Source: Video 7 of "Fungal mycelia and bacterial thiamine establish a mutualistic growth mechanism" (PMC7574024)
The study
The authors grow the bacterium Bacillus subtilis and the filamentous fungus Aspergillus nidulans separately and together, mostly on agar medium, and use live imaging, genetics and metabolite analysis to ask how each affects the other's movement, spread and growth.

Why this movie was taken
It is the bacteria-only condition (monoculture, no fungus), for comparison with movies of the same bacteria grown with the fungus and of a flagella-deficient mutant. The bacteria are B. subtilis strain 168, wild type for flagella, a laboratory strain that does not make the surfactant surfactin. Green is the fluorescent protein ZsGreen made by the bacteria; it marks the cells and does not report a process. Single panel. One image every 10 min; the caption gives a total of 18 h, but the clock printed at top right runs from 0 to about 20 h. Scale bar 100 µm. Some consecutive frames may be near duplicates. The exact microscope for this movie is not stated.

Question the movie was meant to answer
When grown without the fungus, how do the bacteria occupy the field over time, and how fast, if at all, does the area they occupy change?

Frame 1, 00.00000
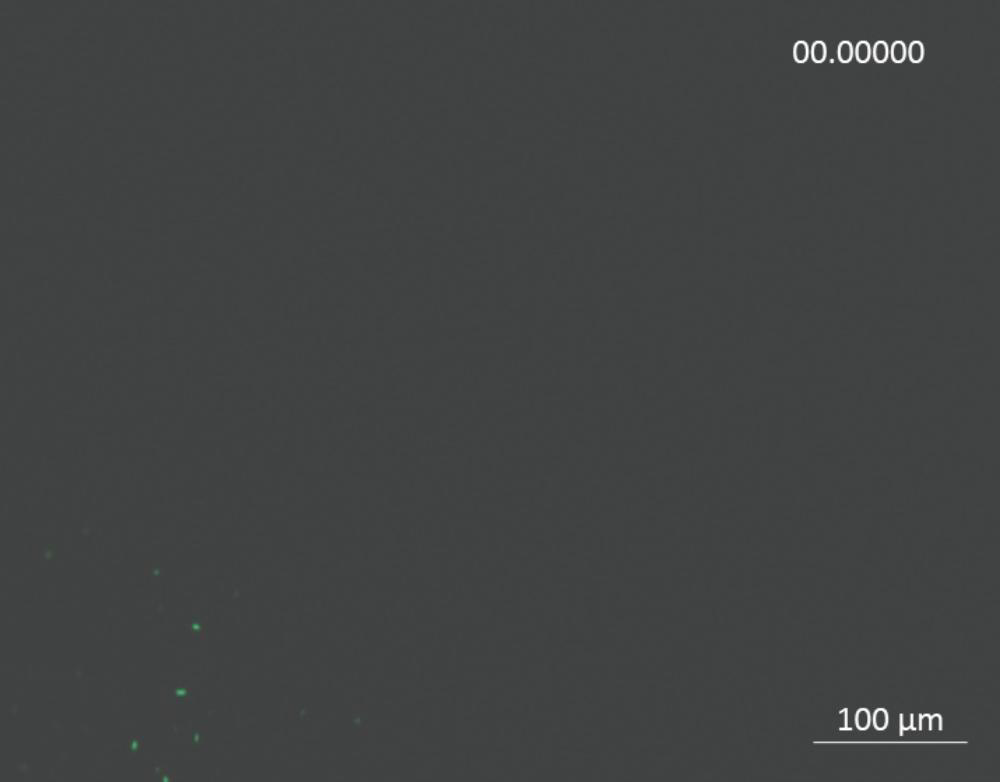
The system is a sparse founding population of *Bacillus subtilis* 168 without its fungal partner. Each rod grows by elongating its side wall and divides at mid-cell, so on a moist surface one founder normally becomes a chain or cluster and then a microcolony. The strain can build flagella, but these need a liquid film to turn in. In other work, swarming over agar also needs surfactin to lower surface tension, and 168 does not make it. Two routes to new ground therefore remain: swimming wherever enough water is present, or growth, in which dividing cells push their neighbours outward. The movie asks how far and how fast these carry the bacteria without hyphae, which might offer a wet path.

At the start, the population is a handful of separate founders in one corner of the field, with the rest of the agar unoccupied. About six ZsGreen-marked bodies are bright, a few micrometres long and tens of micrometres apart, so they are probably single cells or newly divided pairs. Fainter spots nearby may be cells slightly out of focus or carrying less ZsGreen. No microcolony has formed, and a single frame cannot show whether any cell is swimming or has begun to grow.

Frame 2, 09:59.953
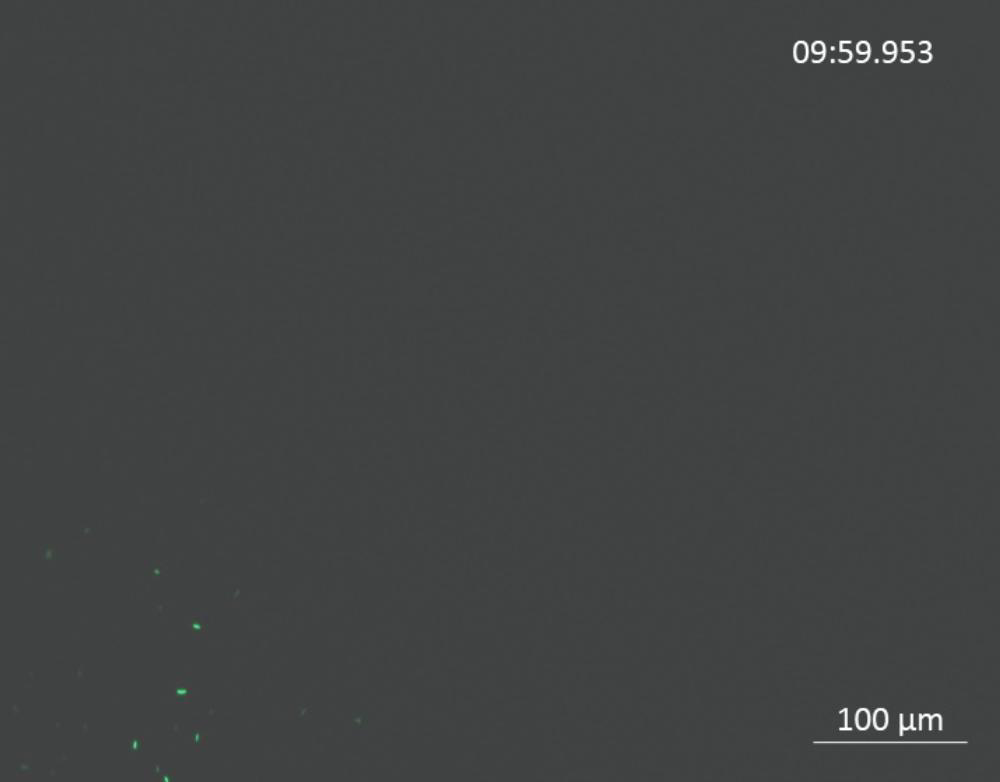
The founders are staying where they landed: over these 10 minutes (the clock reads minutes and seconds) each ZsGreen-marked cell that can be matched keeps its place and its spacing from its neighbours. A swimming *B. subtilis* typically covers tens of micrometres per second in liquid, so a freely swimming cell would almost certainly have left its position. These cells are probably held by the thin water film at the agar surface, which would keep even flagellated cells from moving, though some may simply not be running their flagella.

Growth is not yet measurable. The bodies look crisper and more rod-like, including several faint ones, but focus has sharpened, so this is not evidence of elongation or of more ZsGreen. It does support the earlier guess that some faint spots were cells out of focus. No founder has clearly become a chain or cluster, which fits either a lag after plating or too little time for a division, and the occupied area is unchanged.

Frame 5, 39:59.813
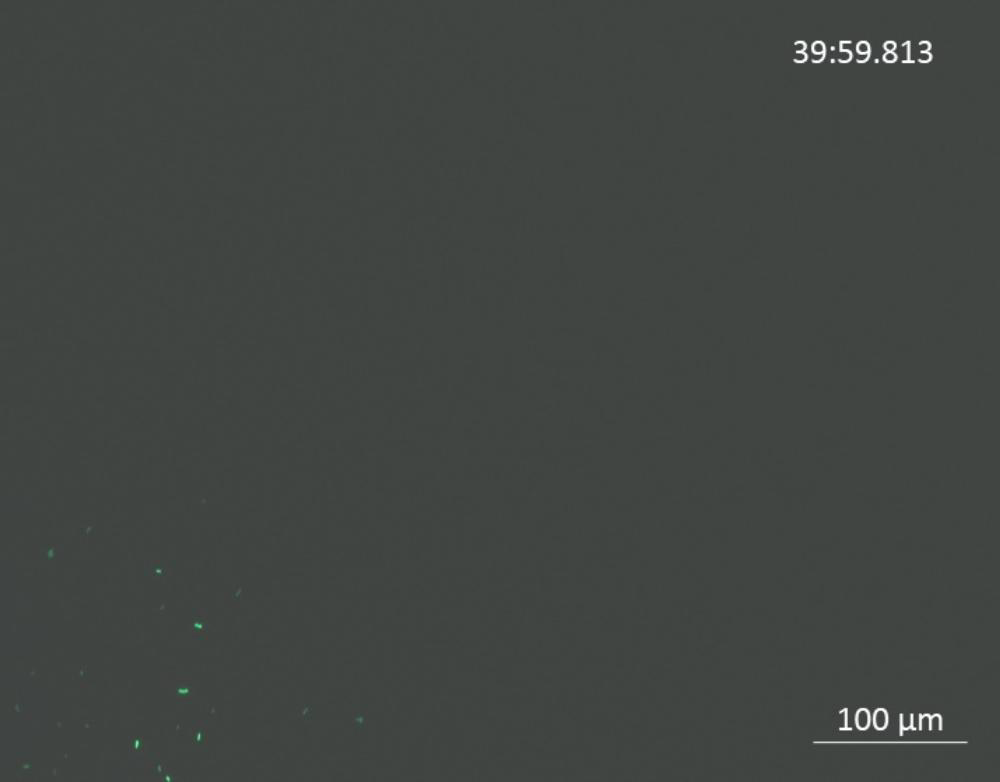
The founders are still in place and still in lag or growing slowly, so neither swimming nor growth has opened new ground. Over these 30 minutes the ZsGreen-marked cells keep their pattern and orientations, faint ones included. They all shift together by only a micrometre or two, which is drift of the sample, not motility. The longer interval strengthens the idea that the cells are pinned at the agar surface or not driving their flagella.

On rich medium at 37 °C, *B. subtilis* can double in 20 to 30 minutes, so fully active founders should have roughly doubled in length by now. Instead, the longest bright body is at most slightly longer, and its bright neighbour shows a hint of a waist. That could be a cell nearing division or an already divided pair, but the difference is close to the resolution limit and focus is still sharpening. The founders are probably rebuilding ribosomes and enzymes after transfer, or are limited by temperature or nutrients.

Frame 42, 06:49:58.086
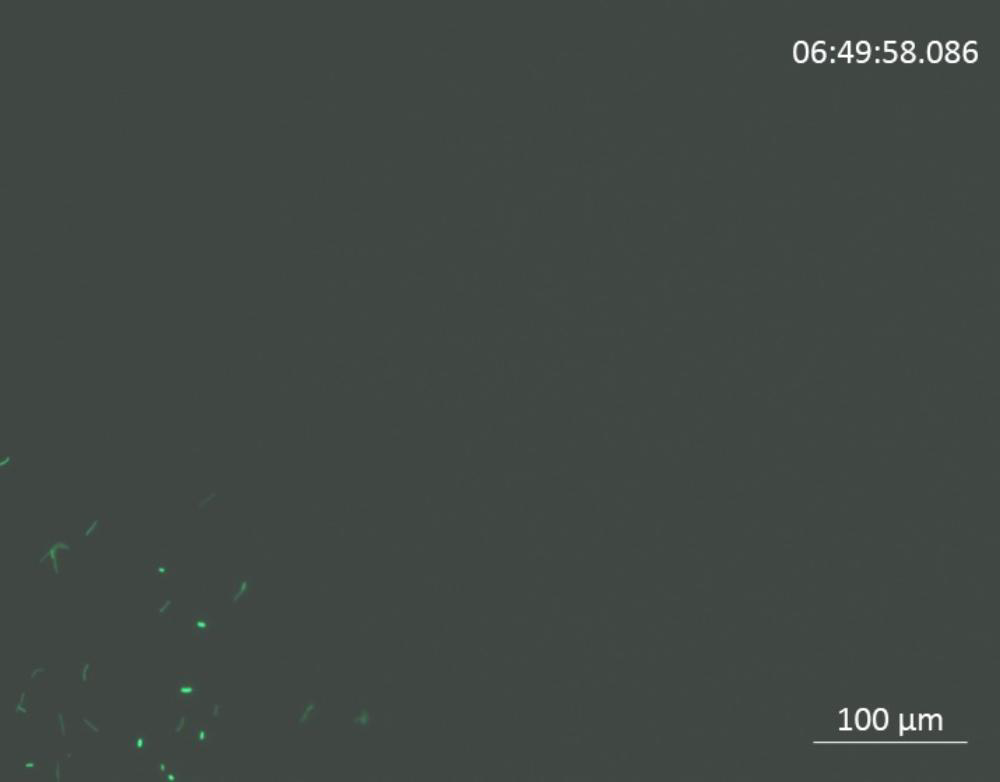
The population has split: the faint founders have left lag and are growing in place, while the brightest ones have stayed arrested. Faint bodies near 5 µm have lengthened to about 10-15 µm, most visibly after roughly 4 h, and one has become a branched-looking cluster with arms spreading several directions. *B. subtilis* does not branch, so this is probably chains of unseparated daughters buckling or lying across one another, though septa are unresolved. Most gained only one or two doublings in six hours, far below the strain's capacity.

The bright rods kept their length, so my earlier hint of impending division was wrong, and faintness was not just poor focus. Non-growing cells, whether dormant, injured or dead, could retain stable ZsGreen, whereas growth dilutes it; expression may also differ.

Every founder remains anchored, so new ground is gained only at each chain's ends, with no swimming visible. One chain entering at the field edge also lengthened gradually.

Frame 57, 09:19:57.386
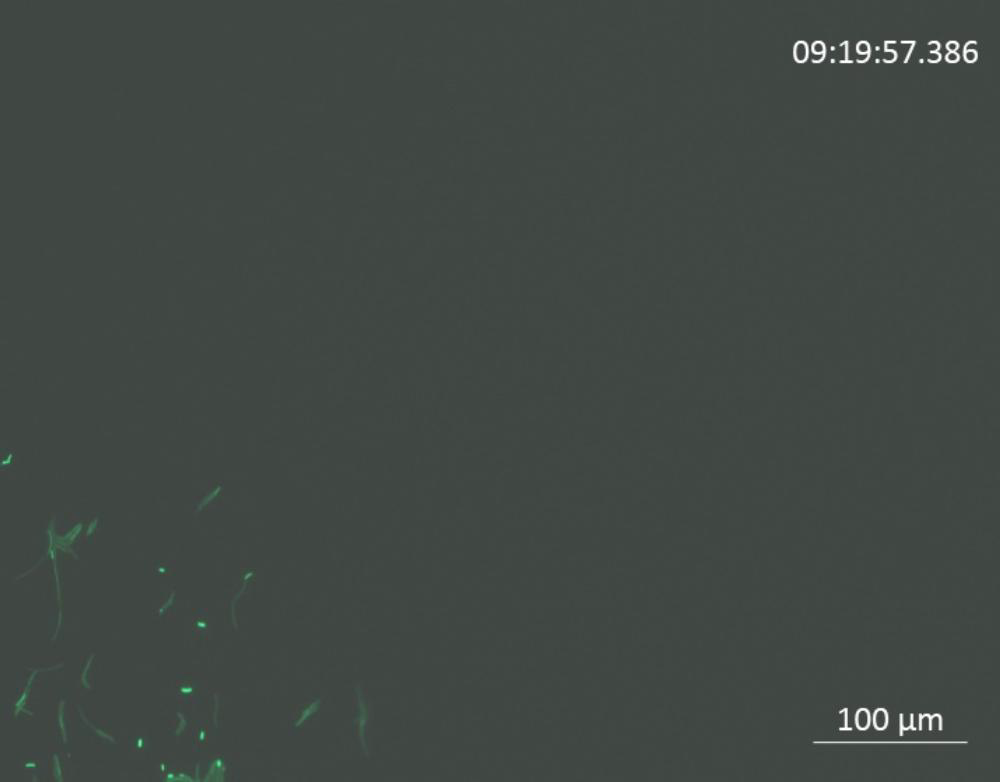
The growing founders have sped up and now behave as anchored, chain-forming lineages that spread by pushing. The longest arm of the branched-looking cluster extended steadily from about 13 to 55 µm, doubling roughly every 70 min. Because elongation along a chain adds up, its tip advances without any cell swimming. Other founders reached about 30-40 µm, while several stayed short.

Such chains are probably daughters that divide but stay joined, as strain 168 does on agar in other work (PMC6533293). In *B. subtilis*, the sigma factor SigD switches on both flagellar genes and wall-cutting autolysins (PMC13277317), so a SigD-low state would explain chaining and the lack of visible swimming together, though septa remain unresolved. Some lineages became thicker bundles, as expected when chains buckle and fold alongside themselves.

A second source of cells has also appeared. From about 8 h, a dense raft has been pushing in from the field edge, about 13 µm deep by now and with bright bodies at its leading side. It is packed from the start, so it is probably the rim of a crowded population outside the field, not the offspring of founders seen here.

The isolated bright rods are still arrested. Growing chains held their ZsGreen signal while lengthening severalfold, so they must be making new protein; dilution alone cannot explain the difference. Most of the field remains empty.

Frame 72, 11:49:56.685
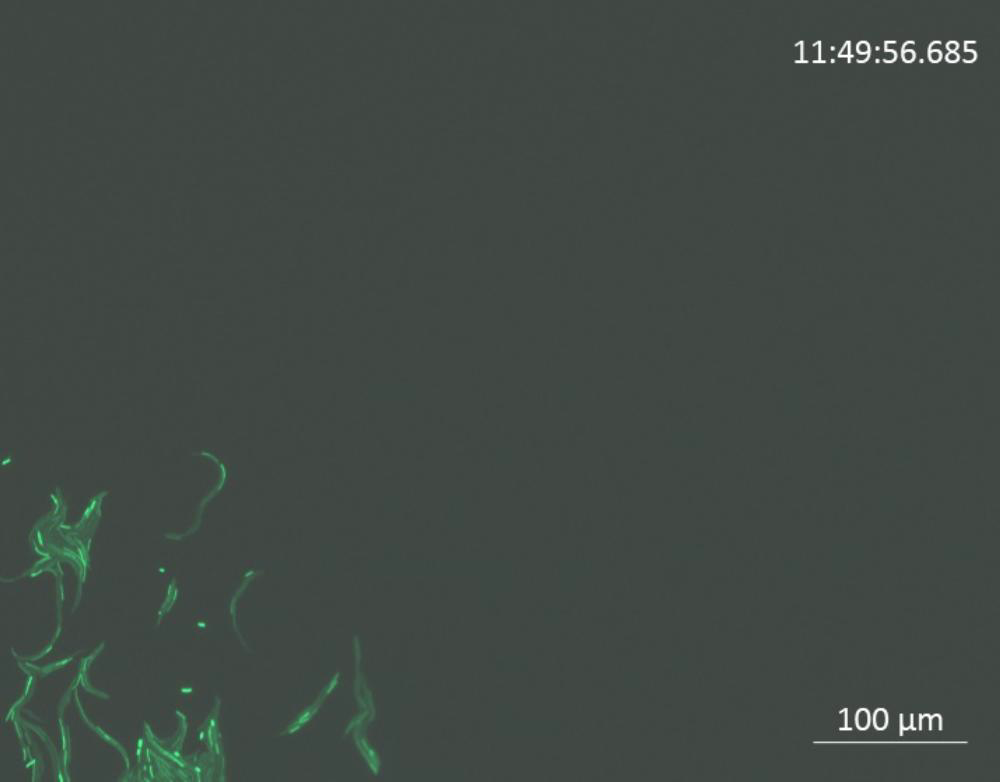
The anchored lineages are still growing roughly exponentially, and they now buckle as much as they extend. The lone thread farthest from the agar corner lengthened from about 20 to 85-90 µm, roughly two doublings at 70-80 min each, bending into a hook as its two ends advanced in opposite directions. That fits growth all along a chain whose middle is held by surface drag. Growth is uneven: a neighbouring chain gained only about half its length. A short lineage folded into two parallel strands, and the branched-looking cluster thickened into looped bundles. In other work, friction with the agar makes chains of strain 168 buckle locally once they pass a critical length (PMC6533293).

Short bright segments now alternate with dim ones along the threads. This supports chains of separate cells, since ZsGreen would mix within one continuous cytoplasm, though overlap could brighten bundles. Expression probably varies between sister cells.

The packed raft from the field edge has also advanced, from about 13 to 40 µm deep, or roughly 0.2 µm/min. Two arrested bright rods in its path were shoved some 10-20 µm without lengthening, so contact with a growing crowd can move a cell that neither grows nor swims. Bright rods the raft has not reached keep both place and length. Beyond the founders the outer limit advanced only about 10-25 µm, so most growth still fills gaps and joins neighbouring lineages.

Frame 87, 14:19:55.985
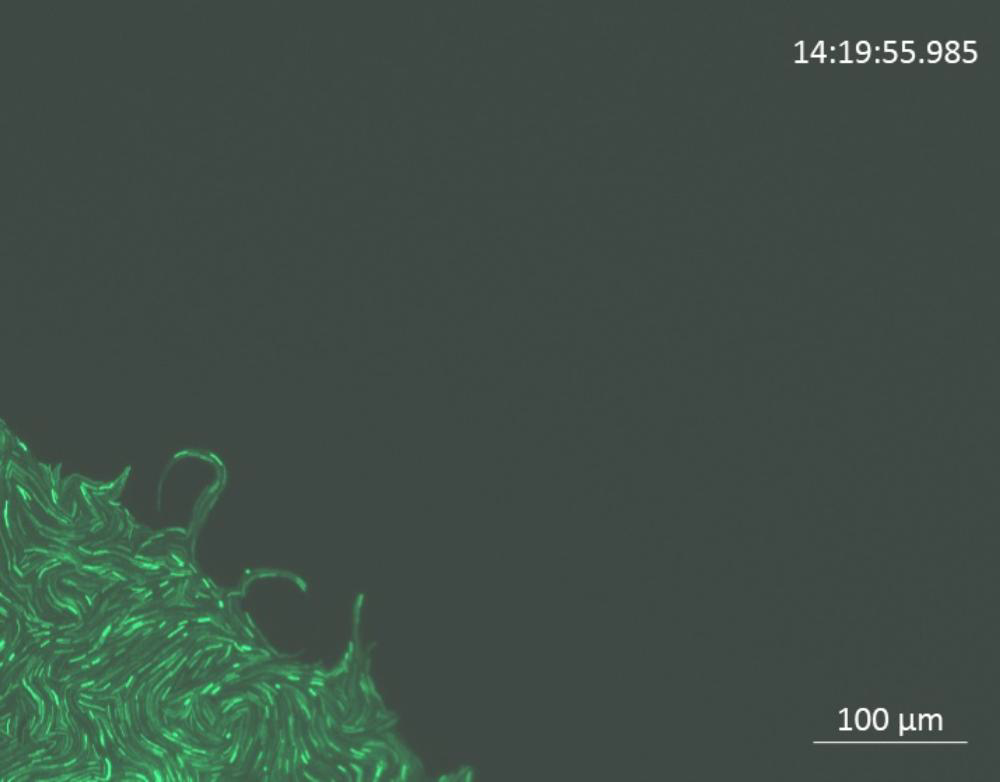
The chain-dominated phase has given way to a collective one: the packed raft at the field edge widened into a sheet and overran the separate lineages. From about 12:20 it spread as a continuous front, then crossed the gaps between founders at roughly 1 µm/min between 13:30 and 14:20, briefly near 1.5 µm/min. Chains just ahead lengthened only modestly in that time, so their own growth cannot explain the filling. Rods far behind the front moved forward with it, in a broad stream reaching 0.6-0.9 µm/min, so cells were delivered from behind. The likeliest driver is the summed growth pressure of a large colony outside the field, released into open space and perhaps helped by wetter ground. Flagellar movement inside the sheet cannot be excluded at 10-min sampling, but the coherent drift looks more like pushing than swimming.

Packed rods now align in swirling domains, as expected when growing rods jostle and shear. The hooked outer thread kept its apex in place while its lower end was engulfed, so the sheet mostly surrounds chains rather than bulldozing them. The isolated arrested rods stayed put until the front reached them, and then at least one was carried along at its edge, as a passive body would be. The outer limit moved far less than the gaps filled.

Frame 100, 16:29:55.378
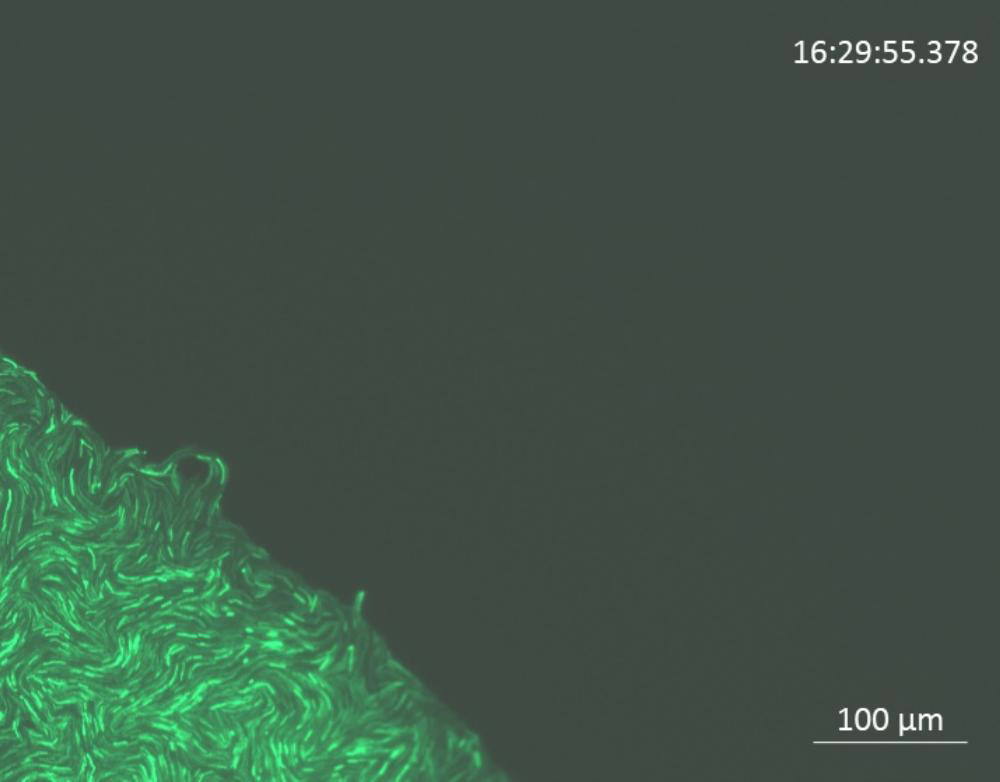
The sheet is now levelling its own edge: the broad stream has died down, and cells pushed from behind fill the bays between projecting chains faster than those chains advance, leaving a nearly straight colony margin. The bays closed by roughly 40-50 µm in 130 min, about 0.3-0.4 µm/min and slower than the earlier sweep, and a second curved chain was swallowed as its bay filled. The straighter flanks gained only about 15-30 µm.

The hooked chain's apex and the upright chain's tip have hardly moved, but the hook has not stopped working. Its free arm joined the sheet, and a bright segment slid some 25 µm from the apex down that arm. Between 14:20 and 15:20 its distance along the loop from a bright segment that stayed near the apex doubled, from about 20 to 40 µm. Chain growth within the loop would do this at about the earlier doubling time, though the sheet may also have drawn the arm in. In surfactin-producing strains, such loops push outward, and surfactin is thought to cut friction with the agar (PMC4403855). Without it, drag may pin this curve while its cells feed back into the sheet.

Rods entering beneath the hook align toward its opening, consistent with flow into free space. Well behind the edge the ZsGreen signal rose by more than half while the outer 20 µm did not, so cells there are probably packing more tightly or starting a second layer. No cells appear detached ahead of the margin.

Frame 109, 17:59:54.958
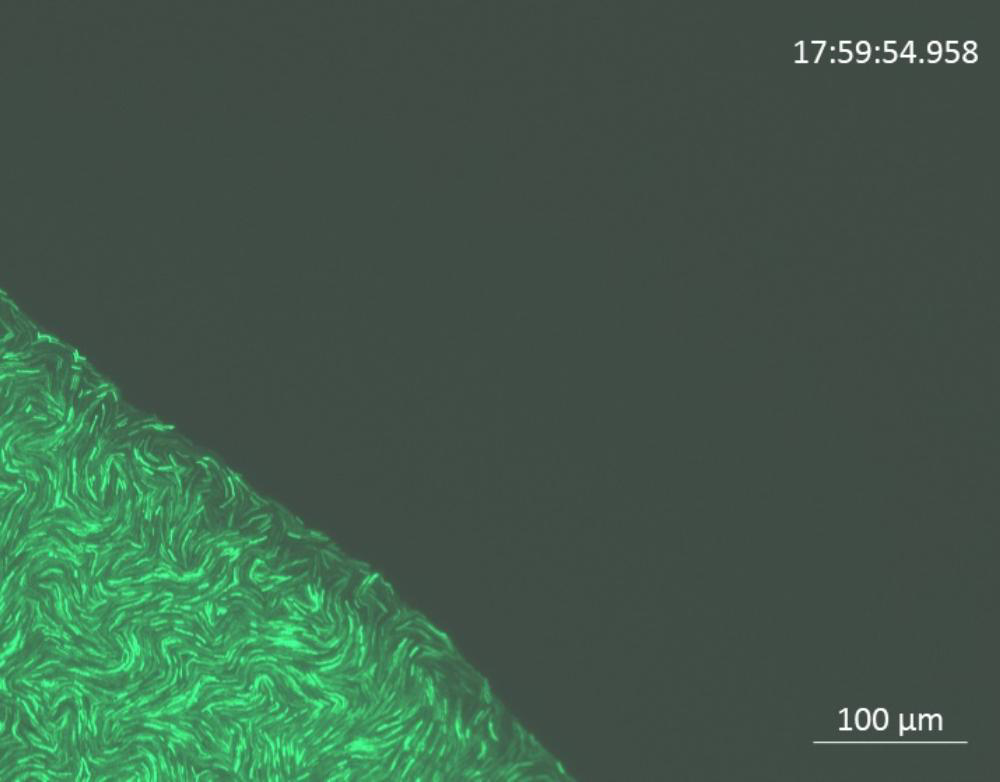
The sheet now advances as one nearly smooth colony margin, having absorbed the last projecting chains. Its flanks gained about 30 µm in 90 min, roughly 0.3-0.35 µm/min and fairly steady. Cells filled the hook's hole by about 17:20; the hook's outer segments stayed almost in place while neighbouring rods closed the shoulders around it. The upright chain was likewise engulfed from its base and bent over, so neither chain led the expansion.

The source of the push has moved closer to the edge. During the earlier sweep, rods far behind the front streamed forward with it, which fits pressure from a distant crowd. Now rods at the margin moved outward by about 20 µm, those 30-40 µm behind it by only about 6 µm, and swirls deeper than about 60 µm kept their recognisable folds almost in place. The present advance therefore probably arises in a peripheral band about 60 µm wide, which would give steady rather than exponential spread. Averaged over that band, outward stretching need double the tissue only about every two hours, slower than the free chains, so rods there may grow more slowly or send some growth upward. Interior cells may be nutrient-limited or also growing upward. No detached cells precede the margin, so swimming escape remains unsupported.

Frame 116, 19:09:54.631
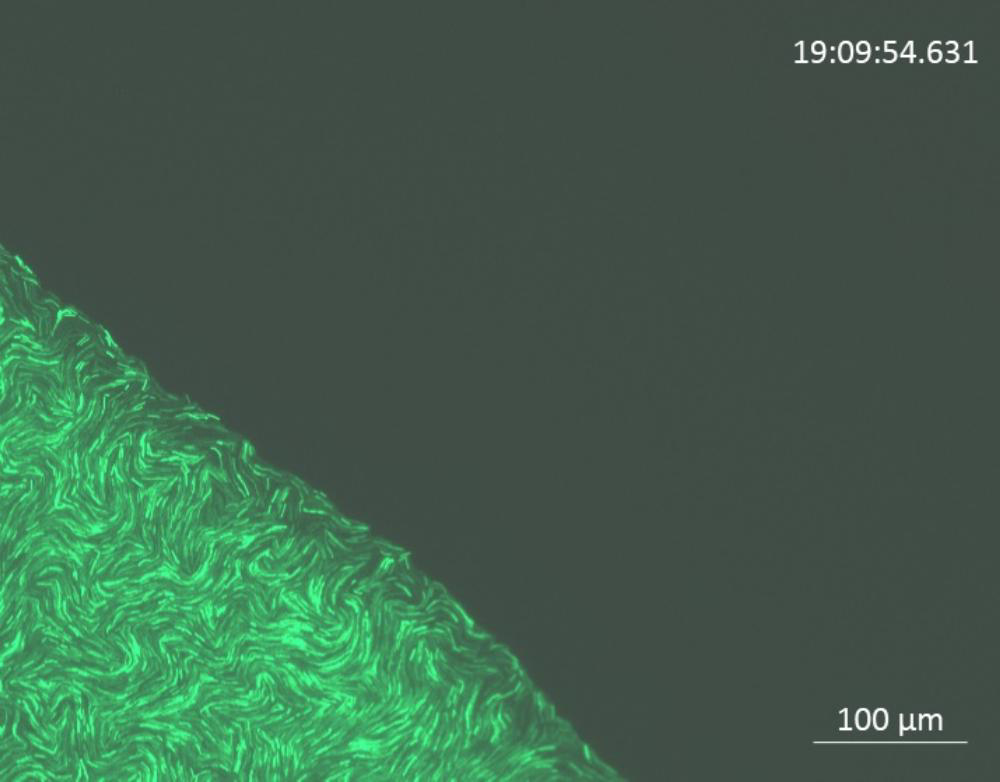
The sheet is still spreading by growth in a peripheral band behind its margin, while the deep interior stays locked in place. The margin gained about 20-25 µm in 70 min, still roughly 0.3-0.35 µm/min, so expansion is steady rather than exponential. Movement is graded: rods near the edge went outward by nearly 20 µm, those 30-40 µm behind it by about 8 µm, a hooked group about 40 µm behind the old edge by only a few, and folds beyond about 60 µm by almost nothing. Each rod is pushed by all the growth behind it, so this gradient supports a growing band some 60 µm wide.

Some bright rods at the margin were carried outward while remaining at the edge, slipping up to about 15 µm along it. That fits passive pushing better than cells swimming past their neighbours, and no detached cells are visible ahead.

The deep sheet shines about twice as brightly as the rim, and both gained a similar fraction in this interval. Extra depth could explain the standing difference: cells that cannot spread sideways may have piled into a second layer, though more ZsGreen per cell is also possible. Nutrient shortage and friction with the agar probably limit the interior's sideways growth.

